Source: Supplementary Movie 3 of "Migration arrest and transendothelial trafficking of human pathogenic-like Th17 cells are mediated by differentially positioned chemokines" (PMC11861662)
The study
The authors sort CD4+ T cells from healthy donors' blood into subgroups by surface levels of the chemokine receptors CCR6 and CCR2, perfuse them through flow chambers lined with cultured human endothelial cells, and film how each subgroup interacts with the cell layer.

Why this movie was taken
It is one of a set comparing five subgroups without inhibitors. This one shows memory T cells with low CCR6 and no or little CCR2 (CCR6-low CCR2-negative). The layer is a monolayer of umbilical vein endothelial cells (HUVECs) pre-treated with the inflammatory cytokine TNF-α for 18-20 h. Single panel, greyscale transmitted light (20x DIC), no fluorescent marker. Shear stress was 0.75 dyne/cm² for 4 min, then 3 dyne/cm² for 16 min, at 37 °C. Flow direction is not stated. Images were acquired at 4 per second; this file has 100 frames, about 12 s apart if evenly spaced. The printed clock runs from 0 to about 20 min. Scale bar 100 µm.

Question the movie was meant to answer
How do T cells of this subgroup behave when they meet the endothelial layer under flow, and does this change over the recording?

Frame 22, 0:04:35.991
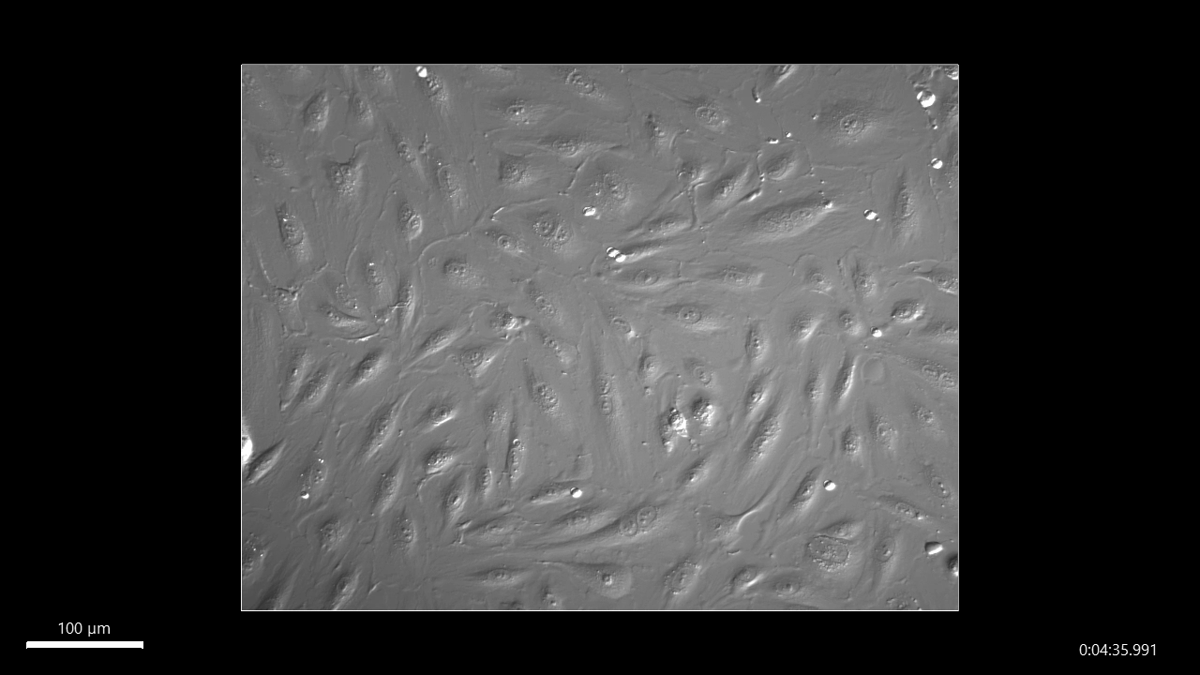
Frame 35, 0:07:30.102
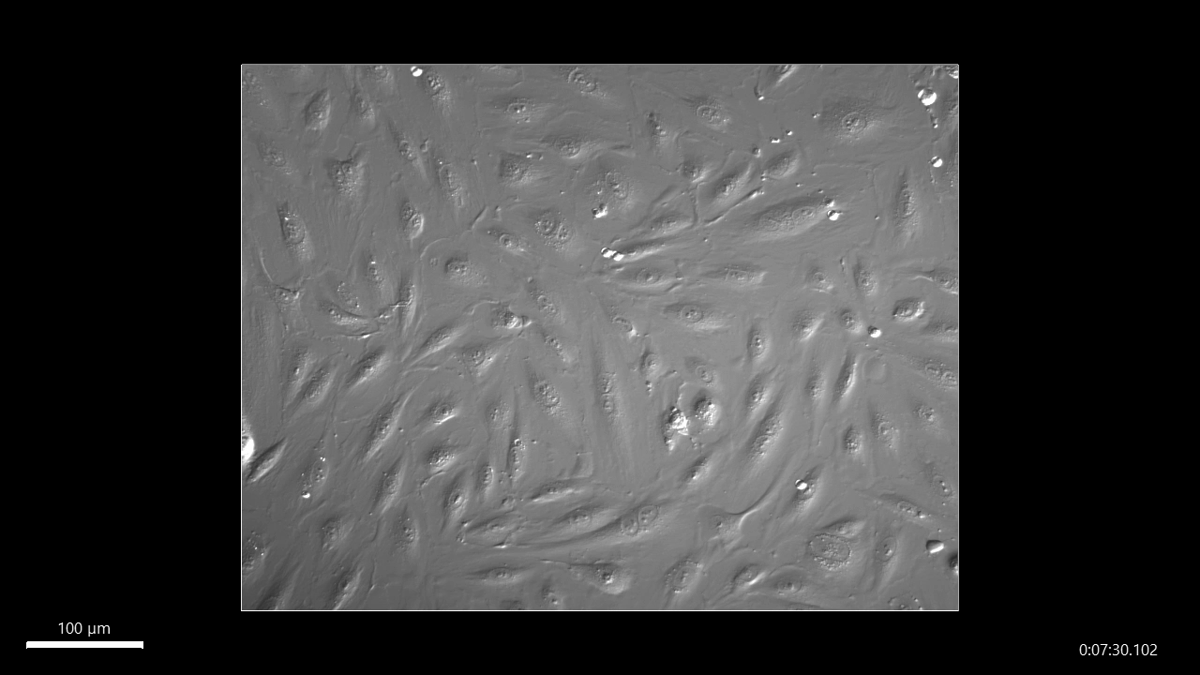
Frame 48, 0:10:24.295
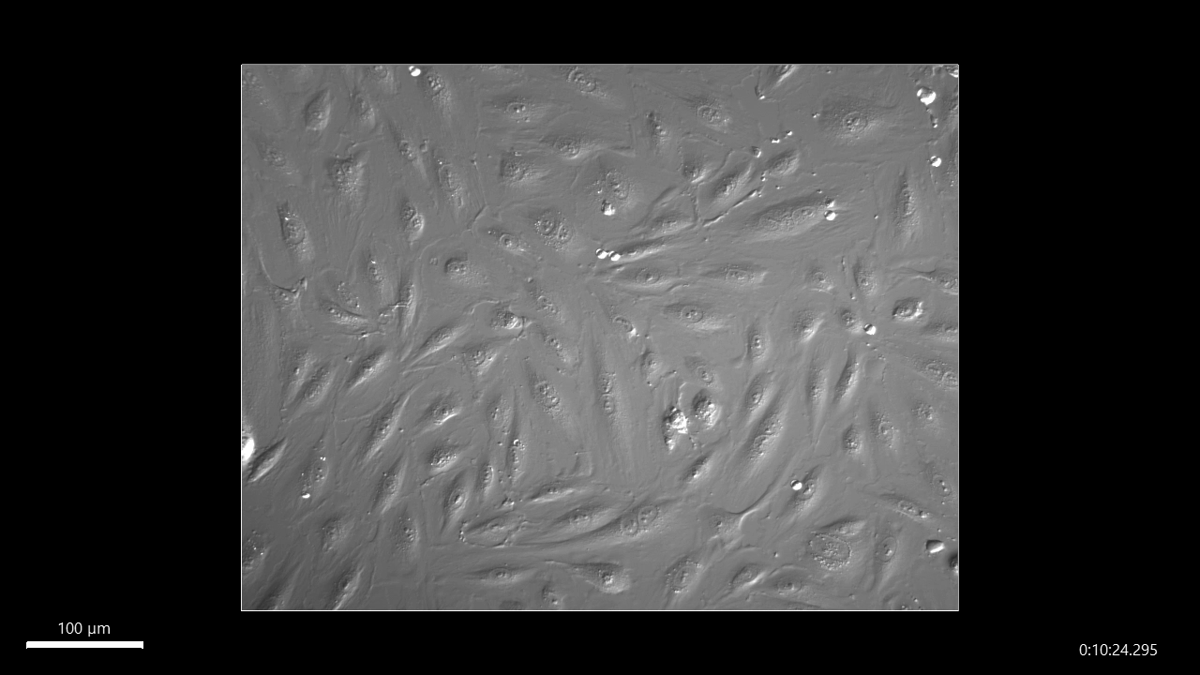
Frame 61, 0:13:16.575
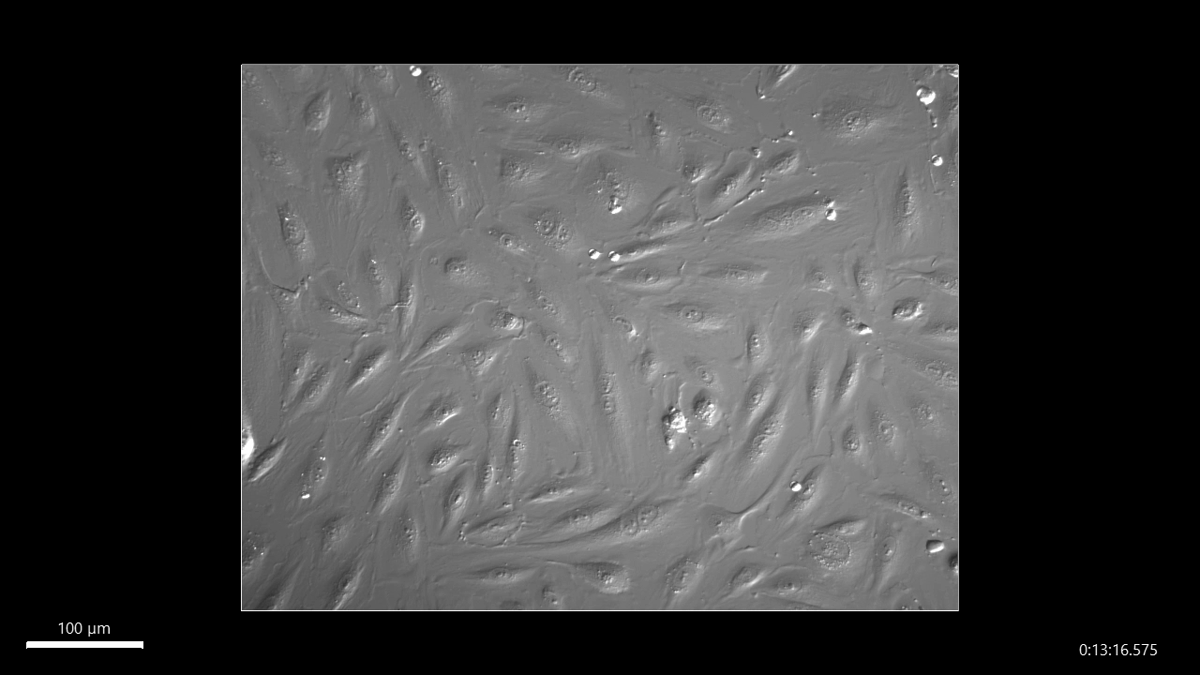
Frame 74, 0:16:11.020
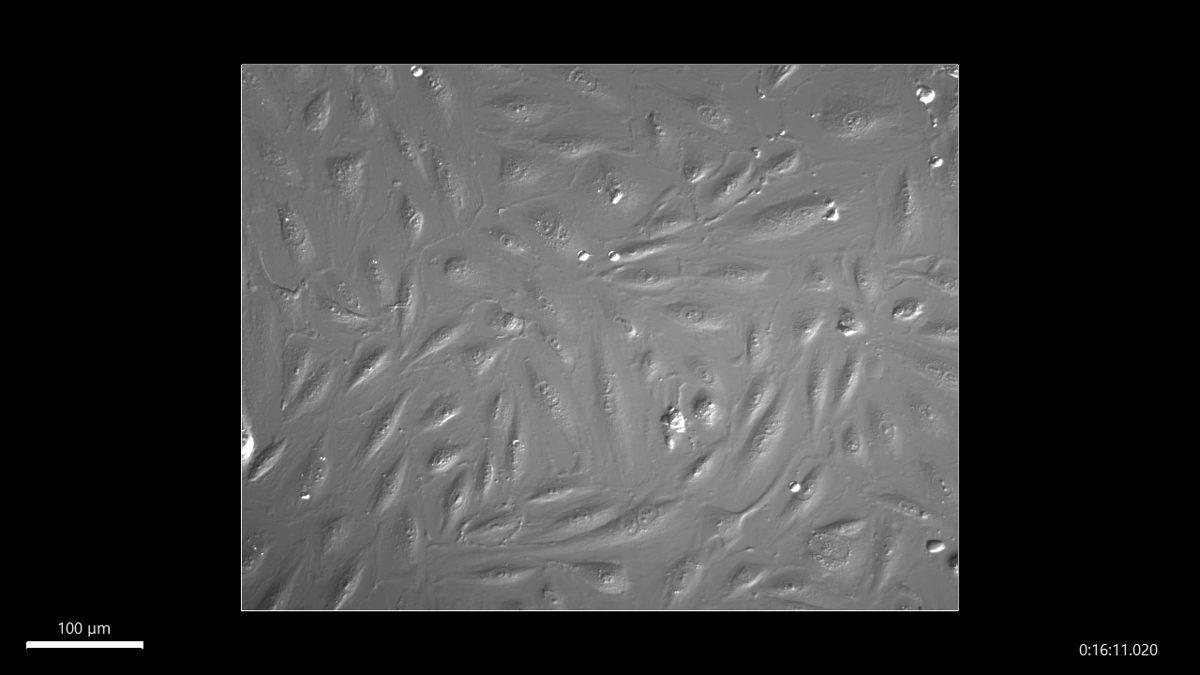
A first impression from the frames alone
One bound T cell slips faster and faster under constant shear, while another slows to arrest. Distances in the notes give about 1.4 µm/min from 4:36 to 10:24, then about 2.4, 3.3, 4.7 and finally 6-7 µm/min by 20:00, with shear nominally constant. Integrin adhesion is usually expected to strengthen with time. In the same field, the T cell beside the large elongated HUVEC's tip slid about 19 µm quickly and then slowed to near arrest. Another crept, accelerated to about 1 µm/s and was lost. This suggests a bistable process. One possibility is that losing bonds loads the remaining ones until the cell runs away, while gaining bonds locks it. Alternatives are a change to downstream crawling, or movement onto HUVEC membrane with less ligand.

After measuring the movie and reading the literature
One bound T cell drifts faster, in spurts
One T cell stuck to a vessel-lining cell layer drifted downstream in spurts, with an average pace that rose about fourfold in 15 minutes while neighbours slid and stopped, but across 31 tracked objects this was one of several mixed behaviours and its cause was not tested.

What cannot be decided comes first: no blockade, ligand image, pump record or full-rate track is available, so the cause of the speed change is untested. The one test I could make of a rear-thread mechanism came out against it: thread length did not predict speed (rho 0.17, p = 0.30).

After the shear step at 4 min most T cells wash away and a handful stay bound. One of them, the downstream member of a touching pair, does drift faster on average: 1.6 µm/min before 10.4 min, then 2.7, 3.4, 4.3 and 6.75, over about 46 µm. Static objects show no drift and the short frame spacing at the end is real. The rise exceeds shuffled blocks of its own steps (p <= 0.0017), but this is one cell chosen because it seemed to accelerate.

The rise is uneven. The cell nearly stops at about 10.5, 12.3 and 14 min and restarts each time; two-minute averages go up and down, and a two-speed fit is about as good as an exponential. In the reader's favour, pauses disappear in the last third and moving speed also grows. The cell is still bound and moving when the film ends, so neither runaway nor re-arrest is shown.

The slide-and-stop neighbour is real, and a second cell did the same, but the first slide follows the shear step within a minute. The cell that reached about 1.1 µm/s and vanished was crossing a nuclear bulge.

Do cells fall into accelerating and arresting classes? Of 31 tracked objects displaced at least 10 µm in three movies, 6 show a rising downstream trend, 10 a falling one and 15 neither. Of the six risers, the first cell is the only one I saw to be rounded; one was not inspected. In Movie 5 a rounded, thread-bearing cell travelled 96 µm in fast, slow and fast phases with no net trend.

Two tracks lean towards rising shear: one crawler sped up downstream and an upstream mover slowed. Several bound cells that stayed put argue against it.

The paper counts rolling, arrest and transmigration only. The nearest work opened describes a bistable, rear-attached downstream state of lymphocytes under flow; what remains new is one rounded cell's rising drift speed. I rate spurt-like, ordinary displacement most likely (about 50%), and the runaway-or-lock idea about 10%.

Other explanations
1. Active downstream crawling (about 25%). For: speeds of a few µm/min suit T-cell crawling (established knowledge); another cell, E (879,332), flattens and crawls late. Against: A shows no clear flattening or lamellipod. Untested: actin inhibition. 
2. Cooperative bond failure, runaway or lock (about 10%). For: A and D speed up, C and the (834,484) cell stop; A's late motion has no long pause. Against: A nearly stopped and restarted at least three times; 15 of 31 objects show no trend; D and C have obvious local or timing causes. Untested: bonds, ligand. 
3. Topography or ligand differences (about 10%). For: D runs away over a nuclear bulge; A leaves a HUVEC tip and its final speed-up occurs beside a neighbour's granular region. Against: other bursts are on apparently flat membrane. 
4. Rising shear (about 5%). For: E moved faster downstream late (1.1 then 2.9 µm/min) and an upstream mover (590,210) slowed from 2.7 to 0.1 µm/min, both in the direction expected of more drag. Against: cell C, the stopped cell at (795,488) and companion B (10.4-16.2 min) did not move downstream while A sped up. No pump record. 
5. Clock, scale or stage artefact: rejected.

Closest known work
Nearest: PMC8058417 (opened), which describes a bistable model of lymphocytes under flow: front attached and rear detached moving upstream, or front detached and rear attached moving downstream. Same: a rear-attached downstream state. Differs: polarised effector cells and direction, not speed of a rounded cell. What is left as new is one rounded cell's rising drift speed. 
PMC10651737 (opened; review): VLA-4/VCAM-1 gives transient interaction and downstream migration with adhered rear; no within-cell acceleration in passages read. 
PMC6527389 (opened): CD4 T cells on TNF-activated HUVECs move upstream first, then more randomly; downstream on VCAM-1 or with LFA-1 blocked. Direction rather than single-cell speed. 
PMC10204262 (opened): post-arrest T cells on inflamed endothelium sorted into probing, crawling, stationary, detached; mixed behaviour expected; no acceleration in passages read. 
PMC7013535 (title/abstract only): catch-bond adhesion model with critical shear rates; not tested here.

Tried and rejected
Uneven frame times as cause: rejected. Stage drift: corrected, too small. Constant mean speed with random steps: disfavoured for this one chosen track (p <= 0.0017). Thread length driving speed: no correlation, against my own reading. My earlier statement that the fast spell ended in a near-stop: withdrawn, the pause lasts about 6 s and motion resumes. Field-wide shear rise: not favoured, but two tracks lean that way. Movie 5's rounded thread-bearing cell (1003,24; 96 µm) went fast, slow, fast with no net trend (rho -0.01). Movie 2's largest displacement (608,243; 47 µm) held about 3 µm/min in each third but is irregular and crawling-like, so a weak comparator.

